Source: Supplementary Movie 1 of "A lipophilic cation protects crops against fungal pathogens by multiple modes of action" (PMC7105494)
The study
The authors test mono-alkyl lipophilic cations, molecules with a positively charged head and an alkyl chain, as possible fungicides against crop pathogens. They also check effects on plants, human cells and a freshwater crustacean.

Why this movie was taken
It belongs to the toxicity tests on the water flea Daphnia magna. Animals were kept for 24 h at room temperature in 1 µg/ml of one compound, then viewed in dishes. Three panels, labelled in the frames: left, C12-G+ (dodecylguanidinium, the active ingredient of the existing fungicide dodine); middle, C18-NMe3+ (octadecyltrimethylammonium); right, C18-SMe2+ (octadecyldimethylsulfonium). There is no solvent-control panel. The images are in ordinary colour with no fluorescent marker mentioned. In this test the authors looked for swimming, escape behaviour when disturbed, and internal movement such as that of the gills. The printed "24h" is the treatment time, not a running clock; the frame interval is not stated. Scale bar 3 mm.

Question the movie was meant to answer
How do the water fleas behave after 24 h in each of the three compounds, and does this differ between them?

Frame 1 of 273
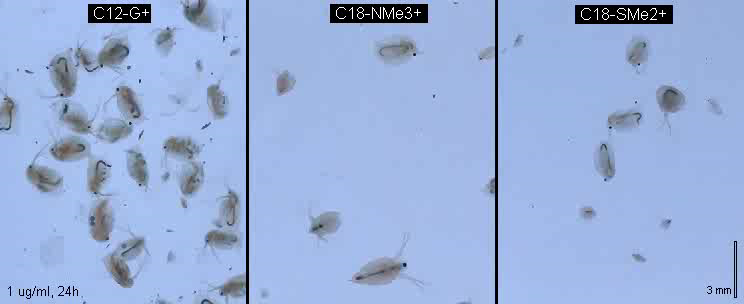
Daphnia magna is a small crustacean in a transparent, two-valved carapace. It swims by rowing with its large second antennae, and inside the shell its thoracic limbs, which bear the gill-like lobes, beat continually and draw in water for filter feeding and gas exchange. A single compound eye steers the animal. All this movement needs working nerves, muscle and ATP supply, so swimming, escape and limb beating form a graded readout of health: an animal can stop swimming while its limbs still beat.

The test compounds pair a cationic head with a greasy tail. Such molecules can insert into membranes, and many collect in mitochondria, so the exposed gill epithelium and energy-hungry muscle are plausible targets, though this movie cannot identify them.

After 24 h, bodies of about 2.5 mm and others near 1 mm, probably adults and juveniles, are present in the dishes. The larger ones are grossly intact, with dark eyes and a curved, dark gut that indicates earlier feeding. Several C12-G+ animals carry dark round bodies under the back of the carapace, probably eggs or embryos in the brood chamber, so these are mature females. In C12-G+ many lie crowded together, often side-on, which could mean they have sunk immobile. The C18-NMe3+ and C18-SMe2+ fields hold fewer, scattered animals, one in C18-NMe3+ with its antennae spread wide. Neither numbers nor posture in one still can establish survival; movement in later frames must do that.

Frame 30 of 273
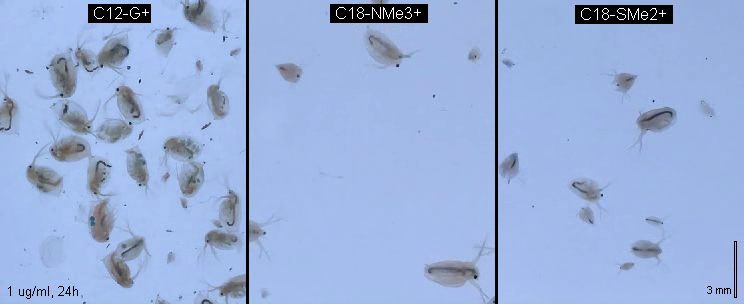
Daphnia in the two C18 compounds are swimming, so their nerves still drive rhythmic antennal muscle, with enough ATP to power it. In C18-NMe3+, a large adult rows forward, then slows near the dish region's edge, while another swims off the opposite way. In C18-SMe2+, adults and small, probably juvenile, animals turn and travel, presenting first flank and then back as their antennae change position. A particle beside the large C18-SMe2+ adult drifts slowly, probably because its strokes stir the water. Other particles stay put while the animals head in different directions, so a shared current is unlikely to be the main cause.

In C12-G+, every animal keeps its place, tilt and antennal posture, which supports the earlier suspicion that they are immobile. The failure could lie in nerve, muscle, energy supply or membrane integrity, and any feeble limb beating may be too fine to see here, so immobile is not yet dead. Head group and chain length both differ from the C18 compounds, so neither alone can be blamed. Without a solvent control, normal swimming vigour cannot be judged either.

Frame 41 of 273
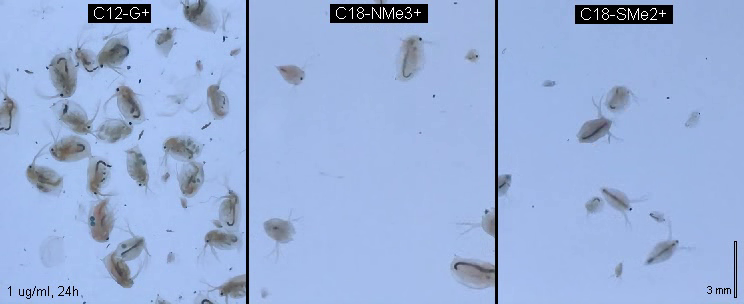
Daphnia in both C18 compounds are steering as well as rowing, which implies that neural control of the antennae and body posture still works, beyond mere muscle contraction. In C18-SMe2+, the large adult swings its head through roughly a half-turn, passing close to a neighbour, and rolls from flank to back with both antennae spread. A second adult also rolls to show its back, and nearby juveniles reorient. In C18-NMe3+, the upper adult pivots almost on the spot while another enters from the dish side and turns. Such turns probably come from uneven left and right antennal strokes, though single strokes are not resolved. Whether the close pass triggered avoidance is unclear, and without a control the tilting could reflect shallow water or mild loss of balance.

The C12-G+ animals again show no turn or antennal stroke, extending their immobility. Any weak limb beating remains unresolved.

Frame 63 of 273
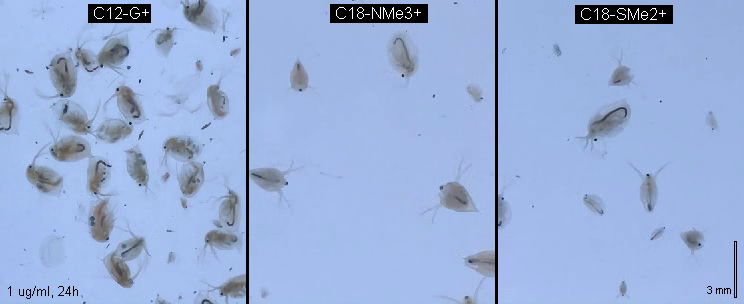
Daphnia in both C18 compounds combine travel with reorientation in more than one plane, so nerve, antennal muscle and energy supply remain coupled. In C18-SMe2+, the large adult meets its neighbour almost head to flank, lingers, then tips end-on with antennae spread and swings round to face away as the two separate. This could be an avoidance response to touch or the neighbour's water currents, but an ordinary turn would look similar. Juveniles nearby also keep tumbling and changing heading.

In C18-NMe3+, one adult swims out of view and another enters from the opposite side, while the upper adult pivots steadily through about a half-turn, from head-up to head-down. A smaller animal turns, then largely holds its place, so activity varies between individuals. Pivoting on the flank might reflect shallow water or mild impairment.

The C12-G+ animals still hold position and posture, even when almost touching, so their lasting stillness looks less like a pause between strokes. Faint limb beating remains unresolved.

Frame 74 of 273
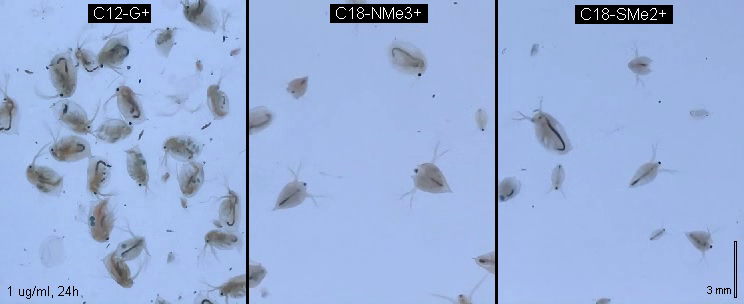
Daphnia in C18-SMe2+ are swimming by discrete antennal strokes separated by pauses, the hop-like rowing usual for this genus. The large adult holds both antennae ahead of its head while nearly still, sweeps them back as its body shifts and swings, brings them forward and pauses, then strokes and swings again. I said earlier that single strokes could not be resolved; for this animal they now can. Alternating power and recovery strokes imply that opposing antennal muscles are still activated in sequence, although vigour cannot be judged without a control. The juvenile below it swings round to head-down, and a nearby adult turns aside.

In C18-NMe3+, two more adults enter and a third rows inward, turning its head upward, while the upper adult keeps pivoting. The smaller animal that had largely held its place tips end-on and turns, so its stillness was a pause rather than paralysis.

No C12-G+ animal makes even one stroke while the large C18-SMe2+ adult makes two, which strengthens the case for immobility. Limb beating remains unresolved.

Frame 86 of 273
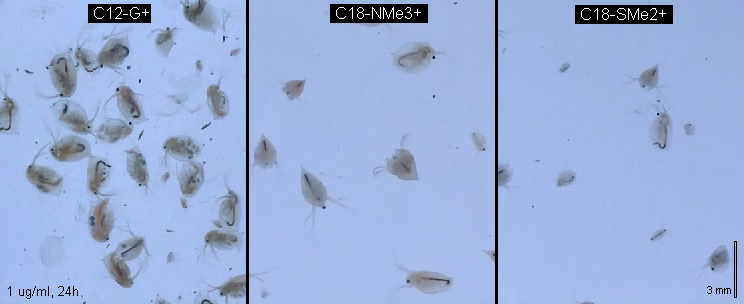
Daphnia in both C18 compounds keep producing repeated antennal strokes, so nerve and muscle can sustain a rhythm, although stroke count and distance travelled do not always match. In C18-SMe2+, the large adult sweeps its antennae back, brings them forward, then rows out of view. Its neighbour rolls from back to flank, to back and to flank again while climbing toward the upper adult. That rolling could be normal steering in three dimensions or mild loss of balance.

In C18-NMe3+, one adult tumbles from head-up to head-down, another swims fully into view, and the upper adult keeps pivoting past head-down until it faces sideways. The adult with spread antennae repositions them several times yet barely travels. Its strokes may be directed up or down, as when Daphnia hover against sinking, or may be weak; without a control I cannot choose.

The C12-G+ animals remain motionless, with no spontaneous recovery so far. Response to disturbance and limb beating remain untested here.

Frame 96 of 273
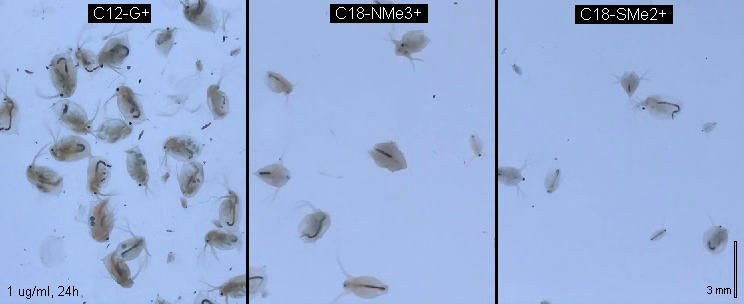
Daphnia in C18-NMe3+ are converting antennal strokes into abrupt turns, so their muscles can still deliver brief, forceful thrust. One adult holds head-down with antennae spread, then flips end-on within a couple of frames and rolls onto its flank, its gut changing from a straight line to a curve. The adult that strokes without travelling folds and extends its antennae about twice more almost in place, then swings round to show its back. That turn makes general weakness less likely and vertically directed, hovering strokes more plausible, though depth is not visible. The bottom adult glides steadily head-first, and the upper one reverses its heading.

In C18-SMe2+, the rolling adult reaches its upper neighbour and swings from head-up to sideways while staying close. Neither darts away, so proximity alone triggers no clear escape here. The lower adult stretches out on its flank, then tips end-on again.

C12-G+ animals remain motionless; the body appearing beside their lowest animal is entering the C18-NMe3+ view.

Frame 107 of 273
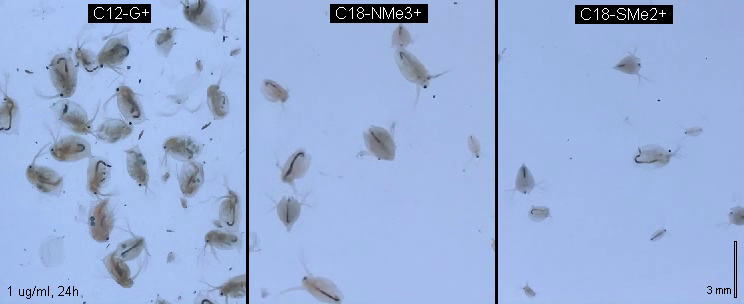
Daphnia in both C18 compounds still break up close encounters and re-aim within a few frames, so nerve and antennal muscle remain able to redirect the body. In C18-SMe2+, the adult that had lingered head-to-tail with its upper neighbour swings through about a half-turn and travels away. This makes active avoidance a little more plausible than at the last note, but an ordinary turn remains possible because the delay after meeting was long. Another adult swings to head-down as the animal beside it moves past.

In C18-NMe3+, the central adult folds, spreads and refolds its antennae while its body stays nearly in place, again fitting hovering or weak thrust. One adult pitches from head-up to head-down, its head ending close to a neighbour that has rolled to face up. The upper adult straightens head-down as another enters behind it. Two smaller animals barely shift, so activity still varies.

The C12-G+ animals remain immobile.

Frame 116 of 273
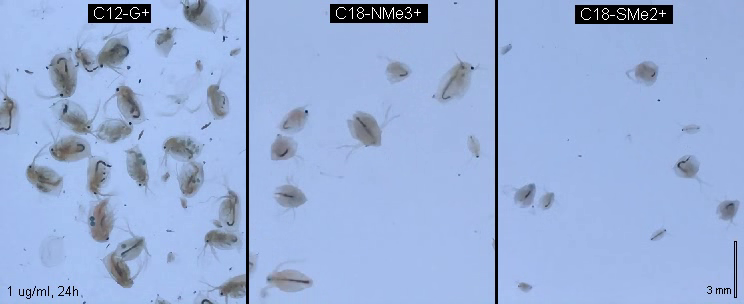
Daphnia in both C18 compounds switch between holding station and rowing, so their nervous systems can still start and stop antennal strokes. In C18-NMe3+, one of the two small animals that had barely shifted suddenly swims inward and swings head-up beside a neighbour. Its stillness was therefore a pause, while the other still hardly moves. The two adults below it come together, stay nearly touching, then separate: one rolls repeatedly and moves off, while the other pivots. Again, contact brings no instant escape. The large upper adult swings from head-down to head-up, and another enters briefly and leaves.

The central adult keeps re-angling its antennae but only drifts slowly, roughly tail-first. Little stroke effort becomes forward travel, which keeps both hovering and weak thrust open.

In C18-SMe2+, a juvenile turns head-up and swims to a stationary adult, which then tilts and shifts; the adult that left its neighbour slows and rolls.

The C12-G+ animals remain motionless.

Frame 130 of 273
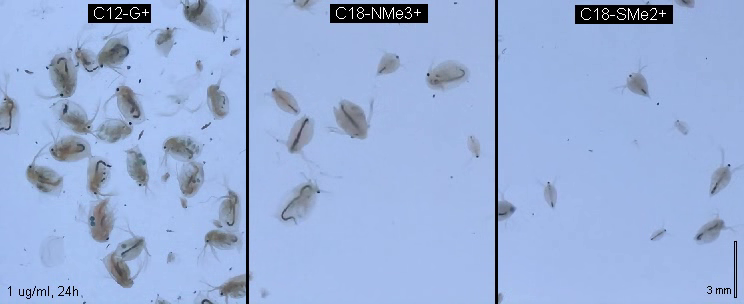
Daphnia in both C18 compounds keep alternating between near-stationary hovering and abrupt reorientation, so antennal strokes can still be timed and directed. In C18-NMe3+, the central adult repeatedly sweeps one antenna back along its body and spreads it again, yet only creeps tail-first. The other antenna changes less, which could mean uneven strokes or simply a tilted view. Its neighbours show that weakness is not general: one flips from head-sideways to head-down within about three frames, the large upper adult swings from head-up to sideways, and the bottom adult glides out of view.

In C18-SMe2+, the juvenile and adult that had met stay almost touching, then part in opposite directions as the juvenile turns head-up. Avoidance remains possible, but again delayed. A quiet juvenile near the dish side starts turning late, so its stillness was a pause; one small animal in each C18 compound still barely moves, leaving its condition uncertain.

C12-G+ animals remain motionless.

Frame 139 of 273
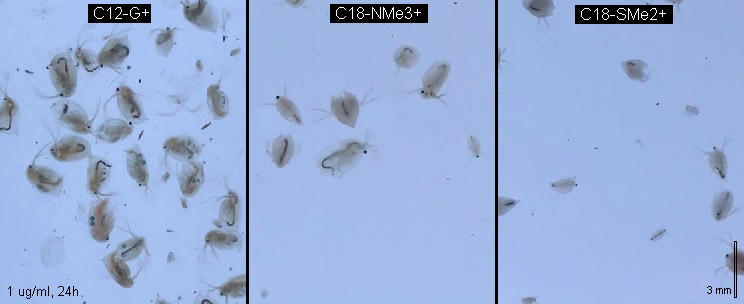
Daphnia in C18-NMe3+ are still turning single antennal strokes into clear forward thrust, which argues against general muscle weakness. The largest adult starts with antennae spread ahead of its head, then jumps head-first as they sweep out of sight. They return forward and its travel shrinks to a slow glide, as expected when water drag quickly stops so small a body between power strokes. The central adult, by contrast, also folds and re-spreads its antennae but only pitches and creeps tail-first, so hovering or weak thrust remains possible for that individual. The upper adult swings from sideways to head-down within about three frames, then holds, and a neighbour tips end-on and stretches out again.

In C18-SMe2+, the lower of two adults near the dish side rows toward the other, which is tumbling, and more animals enter view. A juvenile turns from head-up to sideways. The same small animal in each C18 compound still hardly moves.

C12-G+ animals remain motionless.

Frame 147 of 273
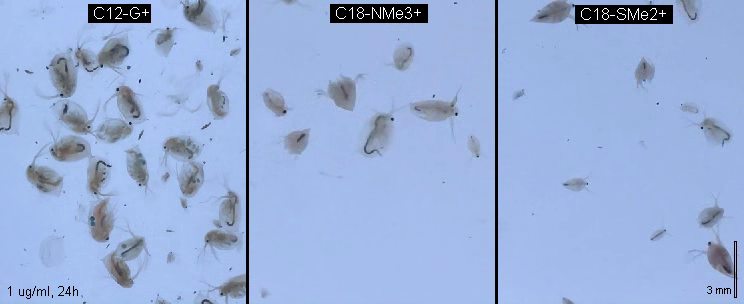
Daphnia in C18-NMe3+ are using single strokes to steer as well as to push. The largest adult sweeps its antennae back again, swings from nearly sideways to head-up within about three frames and shifts toward its neighbours, then holds almost still with the antennae forward. The upper adult pitches sideways just as abruptly after a slower turn, and two animals beside the dish edge roll or reverse repeatedly. The central adult folds and re-spreads its antennae but drifts only slowly. Having pitched over, it now creeps with the antennal end leading along much the same course on which it had been moving tail-first. Its travel therefore does not follow where its head points, which fits strokes aimed largely up or down, as in hovering, though weak thrust with slow carriage by the water remains possible.

In C18-SMe2+, a large adult rows into view and comes close to another, which tips end-on as it arrives. That could be a response to touch or water movement, but this animal was already turning. A juvenile also tips end-on, then stretches out again.

One small animal in each C18 compound still barely moves, and C12-G+ animals remain motionless.

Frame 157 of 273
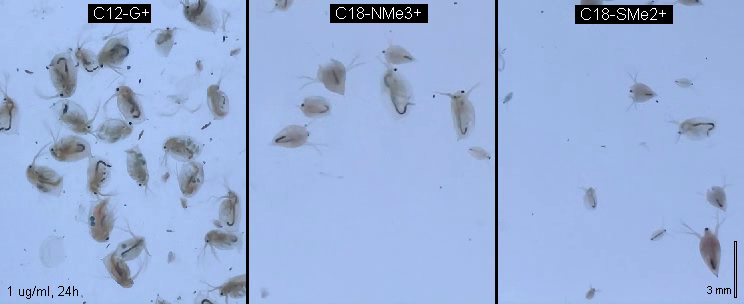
Daphnia in C18-NMe3+ are again coupling a held pause to a sudden power stroke. The largest adult keeps its antennae forward and barely moves for most of the interval, then sweeps them sideways and jumps head-first, stopping almost against the upper adult. That neighbour had already tipped end-on and rolled to show its back, so its turn was not a response to this approach. An adult nearby swings from sideways to head-up, then holds with both antennae spread, and one of the lower pair reverses heading within about two frames. The central adult folds and re-spreads its antennae but only creeps antennae-first, leaving hovering or weak thrust open.

The small, quiet C18-NMe3+ animal turns by about 50 degrees and shifts almost 0.5 mm within about a frame, then is still again. The adult beside it is swinging upright at the same moment, so the juvenile may have made one stroke of its own or been pushed by the water its neighbour moved; this shift alone does not show that it can swim.

In C18-SMe2+, the large adult swings head-up and rolls onto its back view, its neighbour tips end-on, and juveniles tumble. One small animal remains still.

C12-G+ animals remain motionless.

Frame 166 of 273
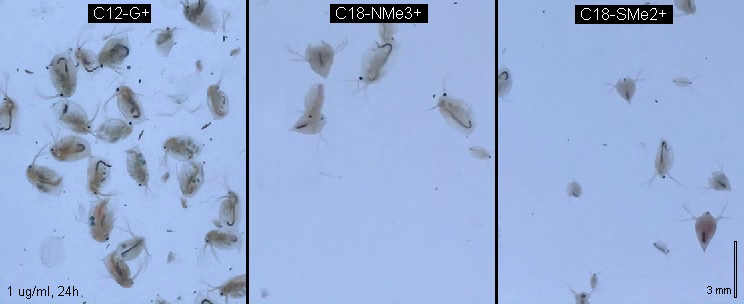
Daphnia in C18-NMe3+ can still reverse heading with an abrupt stroke after a pause. The largest adult first holds head-up, its antennae reaching the tail of the neighbour it had approached, which has already tipped end-on. It then swings through more than a third of a turn to point head-down within about four frames. The timing could fit avoidance after contact, but its tail end soon overlaps an animal above, so an ordinary turn is equally plausible. Lower down, one of a pair also pitches from sideways to head-down and crosses its partner, without either darting away. The central adult folds and re-spreads its antennae at least twice but only creeps antennae-first, again fitting hovering or weak thrust.

In C18-SMe2+, one adult swings from sideways to head-down, while the largest makes a power stroke and rolls to show its back squarely. In the very frame of that stroke the small, quiet juvenile nearby, which lay about one of its own body lengths from the adult's antenna, starts to turn; it rotates about 70 degrees and coasts nearly 0.8 mm while slowing. The adult's wake is the likeliest cause, since swimming D. magna are known to set water moving in trails far larger than their bodies (PMC3966788), but one stroke of its own is not excluded. Juveniles turn and another adult enters. The small C18-NMe3+ animal barely moves.

C12-G+ animals remain motionless.

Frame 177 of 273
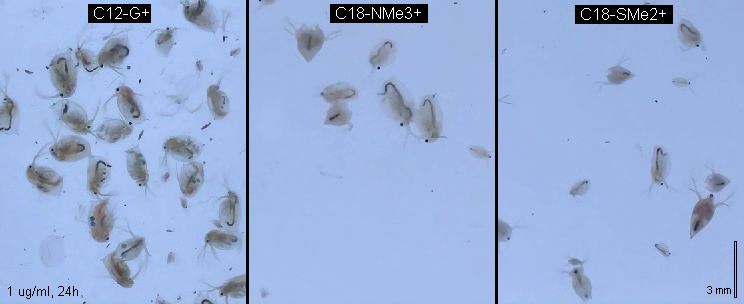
Daphnia in C18-NMe3+ can re-aim and then drive the body forward as separate steps, so steering and propulsion both still work. The largest adult, still head-down, swings from one diagonal to the other between neighbouring frames, pauses, then travels head-first. The animal above had already separated from it before this swing, so touch is an unlikely immediate trigger, though a delayed response remains possible. An adult nearby turns in stages from head-up to head-down; the two end almost touching, so this animal is turning toward company rather than away. The crossing pair uncross and reposition but stay in contact, and the upper newcomer swims fully into view. The adult with spread antennae barely travels, leaving hovering or weak thrust unresolved.

In C18-SMe2+, the largest adult advances slightly and tilts, its neighbour rolls between back and flank, and two adults enter from the dish edges. One small animal in each C18 compound still barely moves.

C12-G+ animals remain motionless.

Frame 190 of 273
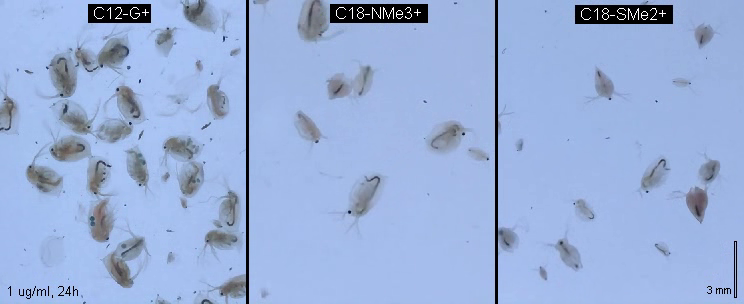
Daphnia in C18-NMe3+ now show the promptest break-up of a close encounter so far, so any sensing-to-muscle pathway behind it would still be fast. The two large adults align head-down, side by side and touching. Within about two frames one turns and jumps away head-first, while the other pivots the opposite way until it faces sideways. Because both change course straight after contact, a response to touch or each other's wake is more plausible than in the delayed partings before, though chance strokes are not excluded. The jumper then glides, its antennae disappearing alongside the body and spreading again. The pivoting adult's head nearly reaches the small, quiet animal, which does not flinch, so that individual's condition remains doubtful. The crossing pair also separates.

In C18-SMe2+, a juvenile leaves an adult it was meeting head-on, another adult swings from sideways to head-down, and the largest shortens as it tips partly end-on. One small animal still barely moves.

No C12-G+ animal strokes or changes place, even where two touch. Inside one egg-bearing female, however, the hindmost bodies in the brood chamber have begun to shift slightly, the first internal change seen in that dish; what moves them is not yet clear.

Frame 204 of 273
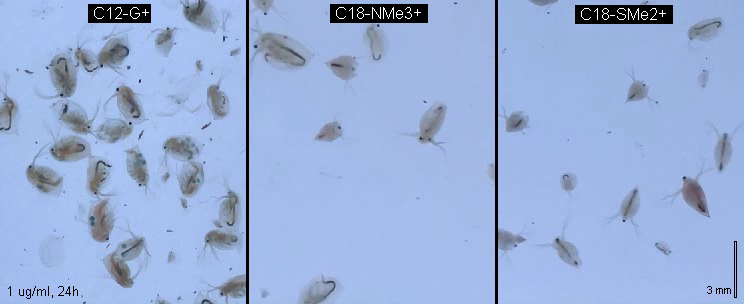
One C12-G+ female now shows movement inside an otherwise motionless body. The dark bodies in her brood chamber change position and shape relative to one another, the hindmost swinging away from the rest, while her outline, eye and antennae stay fixed and the other broods nearby do not change. Water flow or camera shift would not act on one brood alone. Late embryos could be moving, or the mother's abdomen could be flexing; in healthy Daphnia, movements of the abdomen and limbs pump water through this chamber (PMC7540781). A small intruder is another possibility, since flatworms are known to enter Daphnia broods (PMC12100763). The movie does not say which, so neither mother nor brood can be scored from stillness alone. The other C12-G+ animals remain motionless.

Daphnia in both C18 compounds keep changing course in three dimensions. In C18-NMe3+, the adult that jumped away glides on head-first until most of it has left the view, and its former companion pivots through an end-on view, then settles head-down with both antennae spread. The small, quiet animal beside it shifts to the view's edge within two frames of that companion's head coming close, then barely moves. As with its earlier jump, a neighbour's wake or one stroke of its own both fit. A mid-field adult swings from head-down to head-up within two frames, holds, then tips end-on.

In C18-SMe2+, a juvenile travels to an adult by the dish side and overlaps it, rather than avoiding it. The large adult stretches out head-up, and two neighbours roll to show their backs. One small animal still hardly moves.

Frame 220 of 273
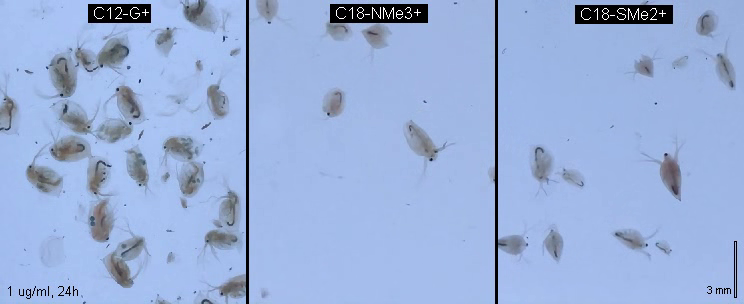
Daphnia in C18-SMe2+ can still bring left and right antennae into one coordinated power stroke, now caught partway through. The largest adult tilts slowly toward sideways with both antennae held forward. Both then bend back together as its body swings head-up and shifts forward, and within about two more frames they are forward again, with the body nearly still. Such a paired sweep and quick reset suggests bilateral motor timing is intact. Nearby, an adult travels up the dish side, pauses, then moves again, and another swims in, turning head-down. A third swings from head-down until its head nearly meets the small, quiet animal, which does not react, leaving its condition doubtful.

In C18-NMe3+, the adult with spread antennae pivots within about three frames, then holds head-down without obvious strokes; resting or hovering both fit. A smaller one above keeps rolling between flank and end-on views.

In C12-G+, the brood of the one female goes on rearranging: the forward bodies bunch together near her back and the hindmost stands apart from them. Her antennae still do not stroke, so whatever drives this is confined to the inside of the carapace. Persistent movement makes a single passive slump less likely, but embryos, the mother's abdomen or an intruder remain open. The other animals remain motionless, with no spontaneous recovery of swimming.

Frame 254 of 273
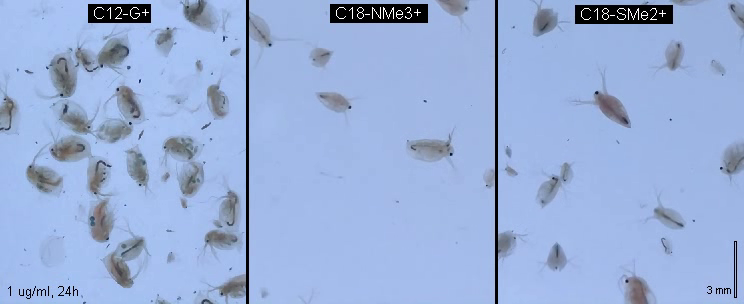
Daphnia in C18-SMe2+ can sustain purposeful-looking rowing, not just isolated strokes. The largest adult sweeps its antennae back at least four times, resets them forward each time, and travels head-first on a fairly steady diagonal by nearly two body lengths. Repeated strokes on one course imply that rhythm generation, muscle relaxation and balance all hold up over successive cycles. A juvenile tips end-on, and an adult swims up until the two touch, with no immediate escape.

The small, quiet animal there is moved again: an adult sweeps right across it, and when that adult has passed the juvenile lies rotated nearer upright, close to its old place, then stays put. It was probably pushed, as with the earlier turn that began with a neighbour's stroke, so it still shows no clear stroke of its own.

In C18-NMe3+, the adult with spread antennae holds head-down for most of the interval, then abruptly swings sideways. Its hold was therefore a pause, not paralysis. During that hold no limb beating can be made out within it, so failure to see limb beating in C12-G+ says little. A smaller adult pivots slowly, and others enter or leave.

In the C12-G+ female the brood bodies keep shifting at first, then settle into a new arrangement. No C12-G+ animal swims or strokes.

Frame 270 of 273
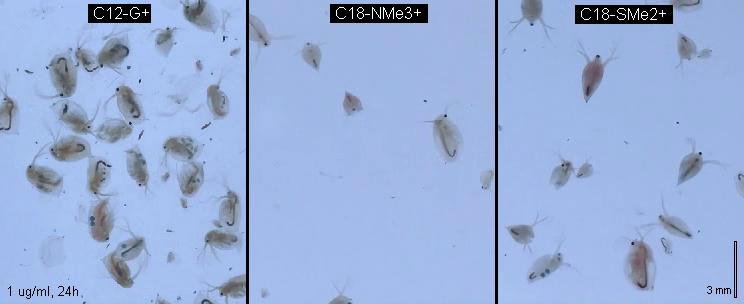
Daphnia in C18-SMe2+ still turn individual strokes into body pitch as well as forward travel. The largest adult bends both antennae back as it shortens to a partly end-on view, then resets them forward and stretches out head-up. An adult that entered from the edge rolls from flank to back while turning head-up, and another jumps fully into view within about two frames. A juvenile tumbles repeatedly, ending against an adult. One rolling animal shows several dark round bodies inside its carapace, probably eggs or embryos in the brood chamber; their viability is unknown. The small, quiet animal does not move again now that no neighbour touches it, which fits pushes and wakes as the cause of its earlier turns.

In C18-NMe3+, the adult with spread antennae swings from sideways to obliquely head-up, holds, then turns further. The small animal at the edge stays quiet.

C12-G+ animals do not swim, and the rearranged brood of the one female now holds its new position. Immobility of the antennae and body has lasted almost the whole movie only in that dish, but the spell of movement within one brood warns against reading immobile as dead, and without controls normal vigour in the C18 groups cannot be claimed.

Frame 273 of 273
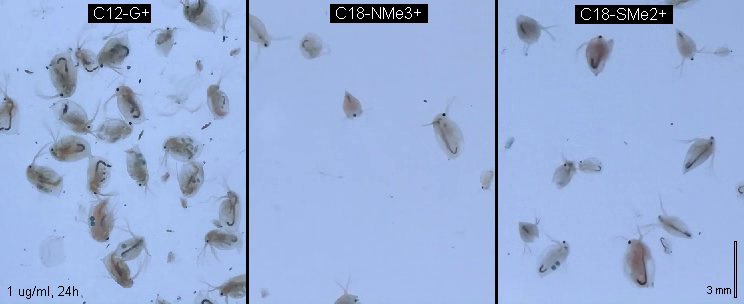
Daphnia in C18-SMe2+ end the movie still rowing, with a power stroke now traceable through successive positions. The large upper adult begins with both antennae ahead of its head, sweeps them outward and then back beside its shell, and moves head-first by nearly half a body length, slowing at the end as it foreshortens. A second adult, farther down, surges later as its own antennae swing back. This offset suggests separate nervous systems setting their own rhythms, rather than a jolt moving both. One juvenile draws away from an adult by about an antenna's length, while another turns to face its neighbour, so encounters still have no uniform outcome. The egg-bearing animal pivots too.

In C18-NMe3+, the upper adult tips end-on and a smaller one straightens head-down.

No C12-G+ animal swims or strokes to the end. Swimming was absent in that compound alone; why, what moved one female's brood, whether limb beating persists, and whether the C18 animals are wholly unharmed remain unanswered here.

